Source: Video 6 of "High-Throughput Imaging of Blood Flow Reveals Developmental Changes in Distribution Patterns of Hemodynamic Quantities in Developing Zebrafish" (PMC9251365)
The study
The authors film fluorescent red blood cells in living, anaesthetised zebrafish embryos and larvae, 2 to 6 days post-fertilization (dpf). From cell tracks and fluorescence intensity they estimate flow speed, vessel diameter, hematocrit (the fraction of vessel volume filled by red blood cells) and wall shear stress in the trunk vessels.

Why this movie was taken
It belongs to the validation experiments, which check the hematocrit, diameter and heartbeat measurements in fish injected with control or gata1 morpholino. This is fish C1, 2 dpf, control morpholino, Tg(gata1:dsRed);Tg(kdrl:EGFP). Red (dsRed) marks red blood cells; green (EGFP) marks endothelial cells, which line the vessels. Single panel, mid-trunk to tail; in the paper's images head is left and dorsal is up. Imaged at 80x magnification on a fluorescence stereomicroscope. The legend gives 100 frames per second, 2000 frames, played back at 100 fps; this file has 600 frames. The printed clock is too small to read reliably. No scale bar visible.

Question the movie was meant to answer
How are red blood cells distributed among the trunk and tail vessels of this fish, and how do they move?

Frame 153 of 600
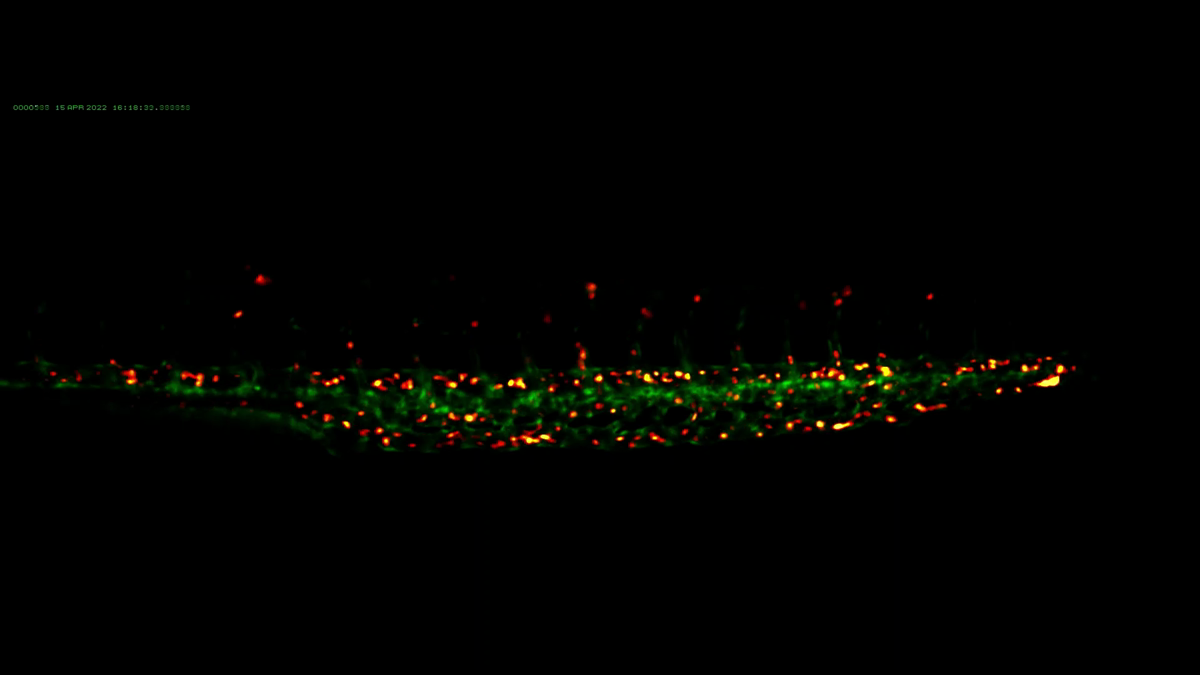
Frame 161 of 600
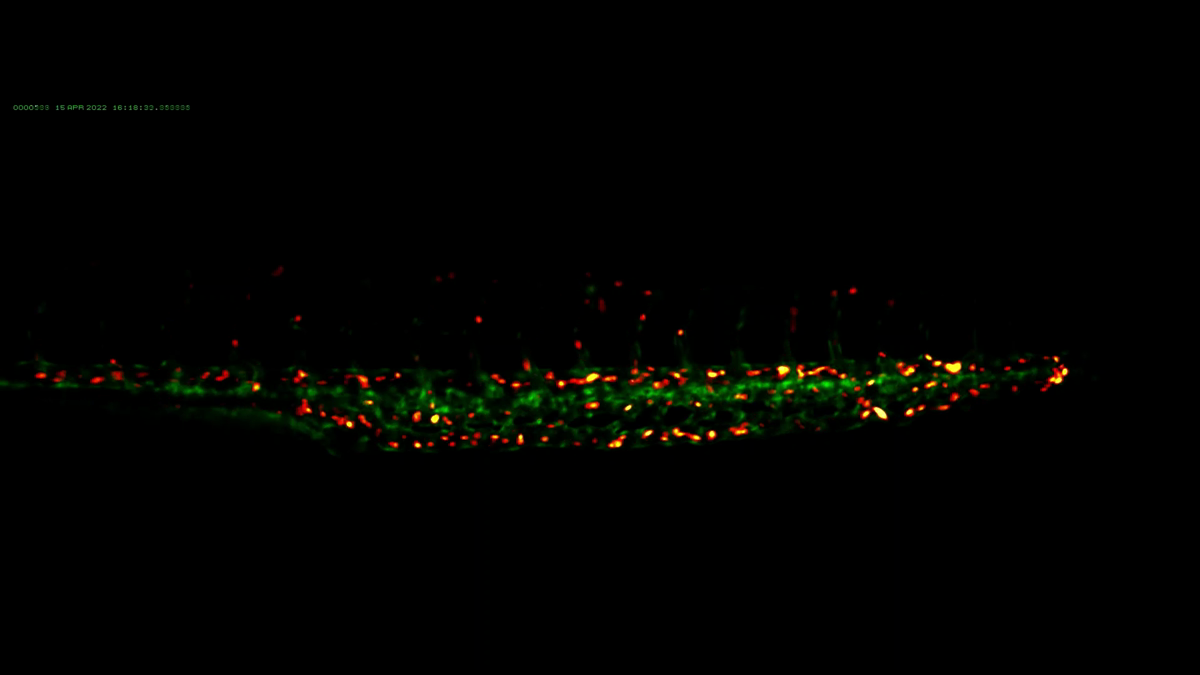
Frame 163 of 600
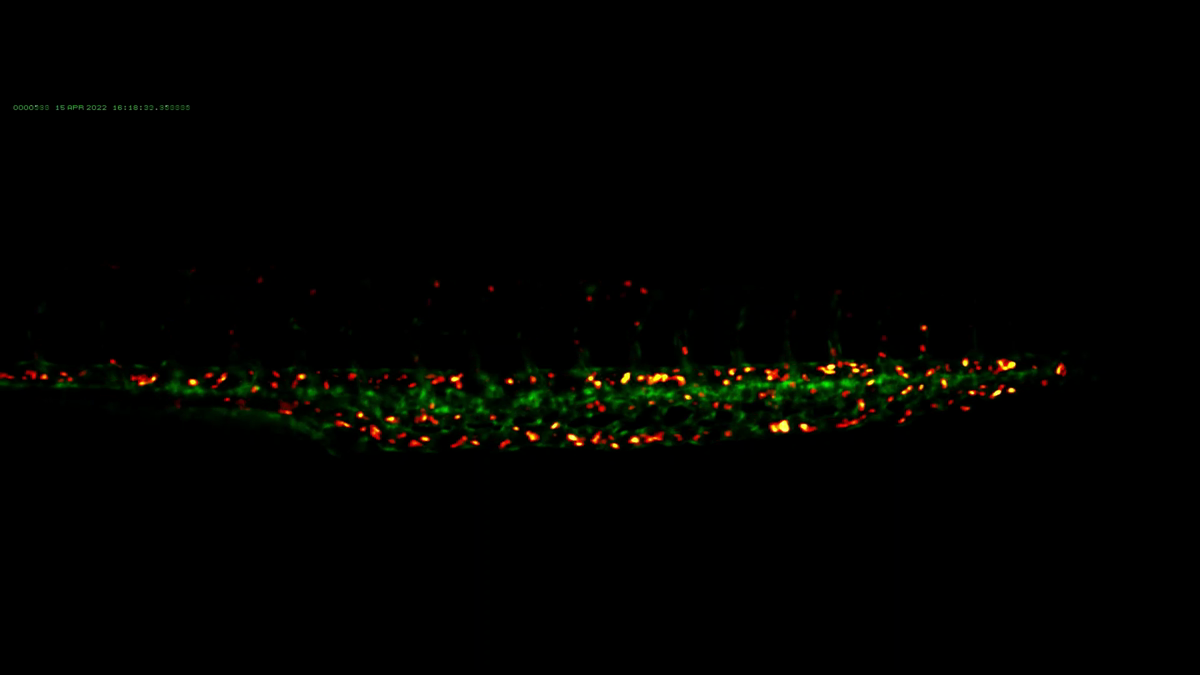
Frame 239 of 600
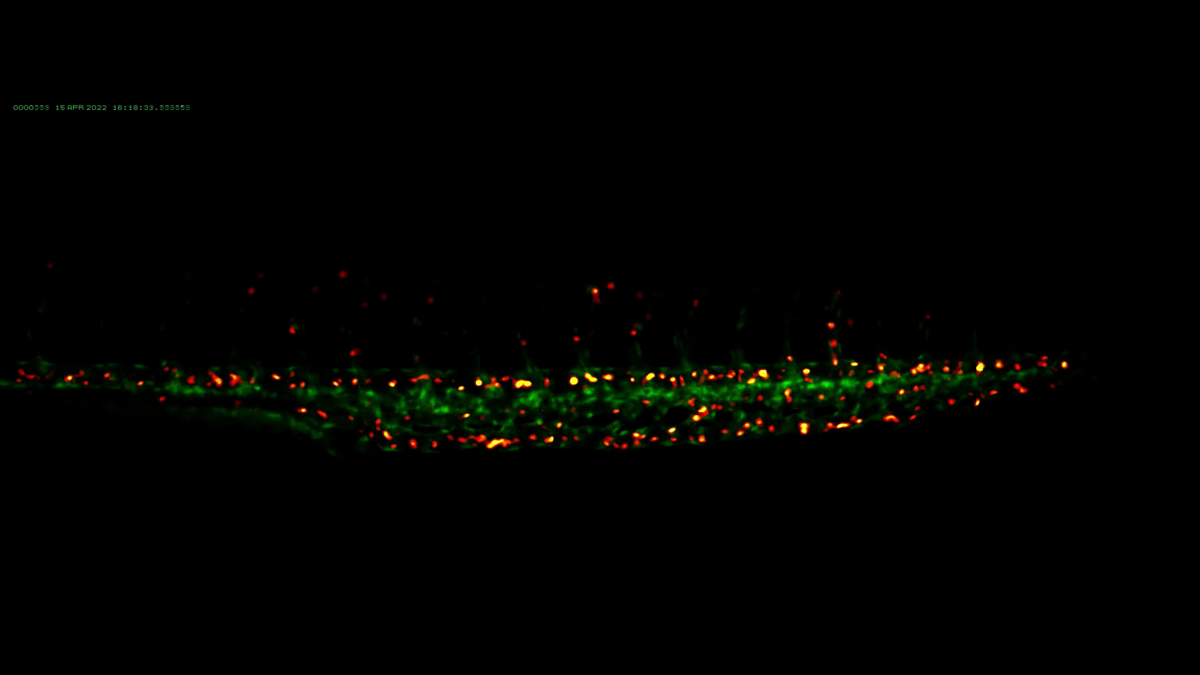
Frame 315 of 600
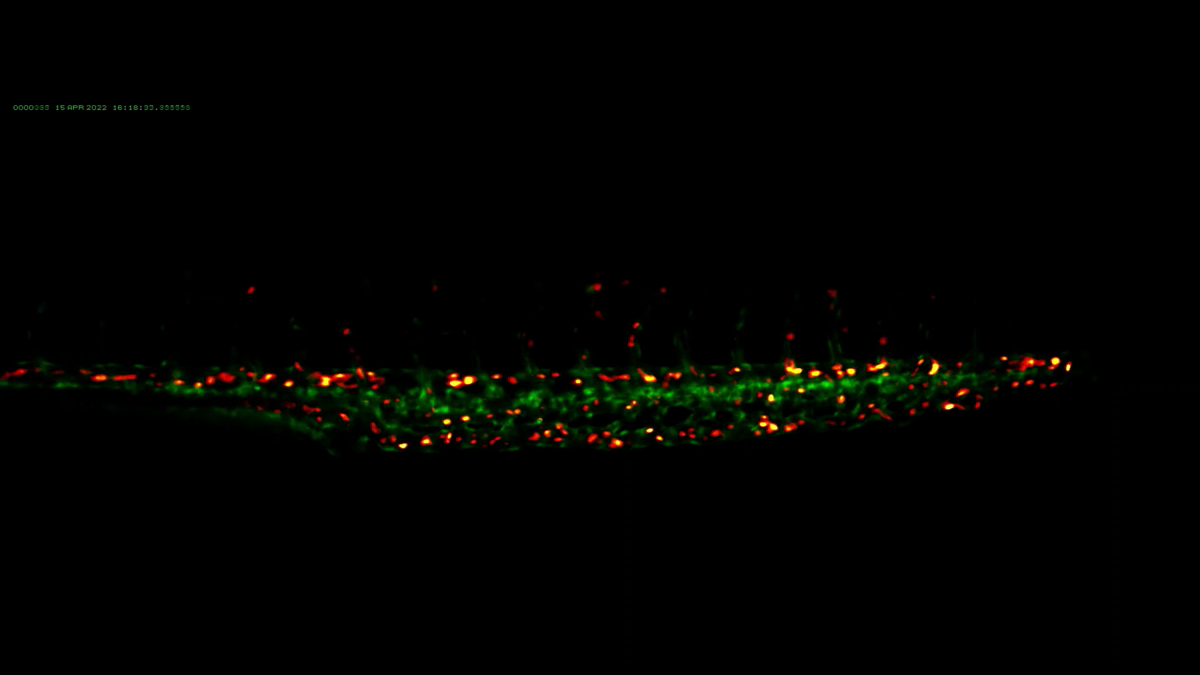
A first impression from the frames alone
Red cells lodge mainly at the outlets of drains, not at the mouths of feeders. Seen: circulating cells stop and later leave at the ventral end of a tail drain (about 109-247), a trunk drain (about 266-326), the next trunk drain (until about 300) and the drain beside the favoured tail feeder (about 553-591). Cells stack at feeder mouths too, but enter with the following surges. Inference: the drain outlet is the narrowest or weakest-driven point of each side loop, because driving pressure has fallen by then and the junction with the vein may be newly made. At 2 dpf this would make drain outlets a transient traffic valve for the whole loop. The sample is small, and cells hidden in front of the artery could be missed.

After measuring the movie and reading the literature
Blood cells stall near ventral drain ends
In one two-day-old zebrafish all nine clearly assignable long stops of red blood cells at the lower ends of trunk vessels were in drains, but a sibling fish showed mostly feeder stops, and the cause of the stops is untested.

The deciding tests, lumen width at each junction and separation of left from right vessels, cannot be run on these movies. What follows establishes where cells stopped in one fish; why they stopped is untested.

Trunk blood in a 2 dpf zebrafish climbs from the aorta through feeder intersegmental vessels and descends to the vein through drains. The stops reported at the drains' lower ends are real. The field is stable, frames are not duplicated, and a beat takes 10.33 file frames. A detector for lasting red signal, checked on kymographs, recovered every named site. Of the ventral events lasting at least 20 frames that I could assign, 9 of 9 were in drains, in 6 vessels; one 30-frame event at the aorta edge stayed unassigned. Assigned feeder stops lasted under two beats. Feeder mouths are partly hidden by the bright aorta.

The outlet explanation is weaker. Held cells sit level with the aorta's dorsal wall, 20-50 pixels above the venous junction. Four of nine cells arrived from above, including a column of three that halted and left together at x359. Two of nine rose from the aorta: at x113 a cell draped over the wall for some 170 frames before descending, and at x680 cells turned from one limb into another. Three, all at x790, are undetermined. No single route covers all nine.

The siblings do not repeat the bias clearly, 0 of 5 movies. In M3, 6 of 7 assigned events were in feeders, but M3 is gata1-depleted. Control C2 is inconclusive: one 58-frame stop ended with ascent, while other cells lingered long at a drain's deep venous end, which favours the reader.

A valve for the whole loop was not shown. During the x359 block the nearest feeder passed 0-1 cells against 1.2-1.7 expected, a lean in the reader's favour that chance readily gives; at x882 traffic was as expected. Mean drain diameters at 2 dpf are no smaller than feeder diameters, although outlets were not measured.

The source paper does not appear to discuss stopped cells; supplement page 6 was read as text only. Perfused aorta-vessel-vein connections are already described (PMC6737902), and occlusion by red cells is modelled (PMC5747476). I judge these ordinary single-file hold-ups at vessel roots, with a drain bias in this fish that is not shown to be general. The leftover lead, dwelling at retained arterial roots, rests on 2 of 9 events.

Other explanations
R1. Narrow or newly made venous outlet (reader), about 20%. For: 9 of 9 assigned C1 events in drains; x359 fully halts a column of 3 cells; C2 deep residence. Against: stops lie 20-50 px above the venous junction; 2 of 9 cells came from the aorta; M3 6 of 7 in feeders; 2 dpf mean diameters are no smaller in drains (vISV 9.05-10.6 um, aISV 8.83-10.2 um; averages, not outlets). Outlet width not measured. 'Weak drive' is doubtful: once a plug stops flow, the loop's full pressure difference falls across it (established knowledge).
R2. Whole-loop traffic valve, about 10%. Feeder x295 had 0, 0 and 1 passages at three levels (1) during the x359 block, expected 1.2-1.7; 13-73% of shifted windows had as few. The zero counts lean toward R2 but are not significant. x882 drain 5 (expected 5.5), next feeder 10 (9.8), x416 4 (3.9), so no effect there. Low power.
R3. Drain bias peculiar to this fish or an effect of my assignment, about 30% (overlaps the best reading): one fish, 6 vessels, 1 event unassigned, feeder mouths hidden in the aorta.
R4. Unusually large or sticky gata1+ cell, about 15%; sizes not measured; not excluded, notably in M3.
R5. Frame duplication, drift or pigment, <3%: cells arrive and leave in a stable field.
R6. Overlap of left and right vessels, about 25% as contributor: at x416 and x882 other cells pass the held cell.
R7. Retained arterial root or shunt as the main cause, about 10%: only 2 of 9 C1 events fit.

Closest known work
Nearest opened: PMC6737902 (Geudens 2019, passages). Three-way aorta-ISV-vein connections form in most segments; at least 77.5% of future arteries carry a transient lumenised, perfused shunt; in future veins the aortic link regresses. Same: the anatomy needed for the x113 and x680 routes. Left as new: only dwell times of red cells at such bases, 2 events in 1 fish; the passages read do not describe stopped cells.
PMC5747476 (passages opened): red cells transiently occlude fine zebrafish trunk vessels and feed back on flow, 4 dpf. Same: occlusion by single cells in ISVs. Differs: no multi-beat stops at drain bases in the passages read.
PMC6294260 (opened, one uninformative passage; abstract): ISVs converted to veins by flow.
PMC11480766 and PMC13351919 (abstract openings only): red cells lingering at bifurcations, microfluidic and in vivo; not zebrafish ISVs in the text seen.

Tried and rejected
Loop-wide valve: counts during stops did not differ beyond chance, though feeder x295 leaned low. Heartbeat-locked rocking: held cells jitter with a 3.0-3.5 frame period, not 10.3, probably frame conversion. Drain bias in siblings: not found, M3 opposite. Whole-fish 2 and 4 dpf movies as developmental test: not classifiable. Outlet width from EGFP: not attempted, lumen unresolved at the aorta. Arterial root as a general cause: fits 2 of 9 events only.

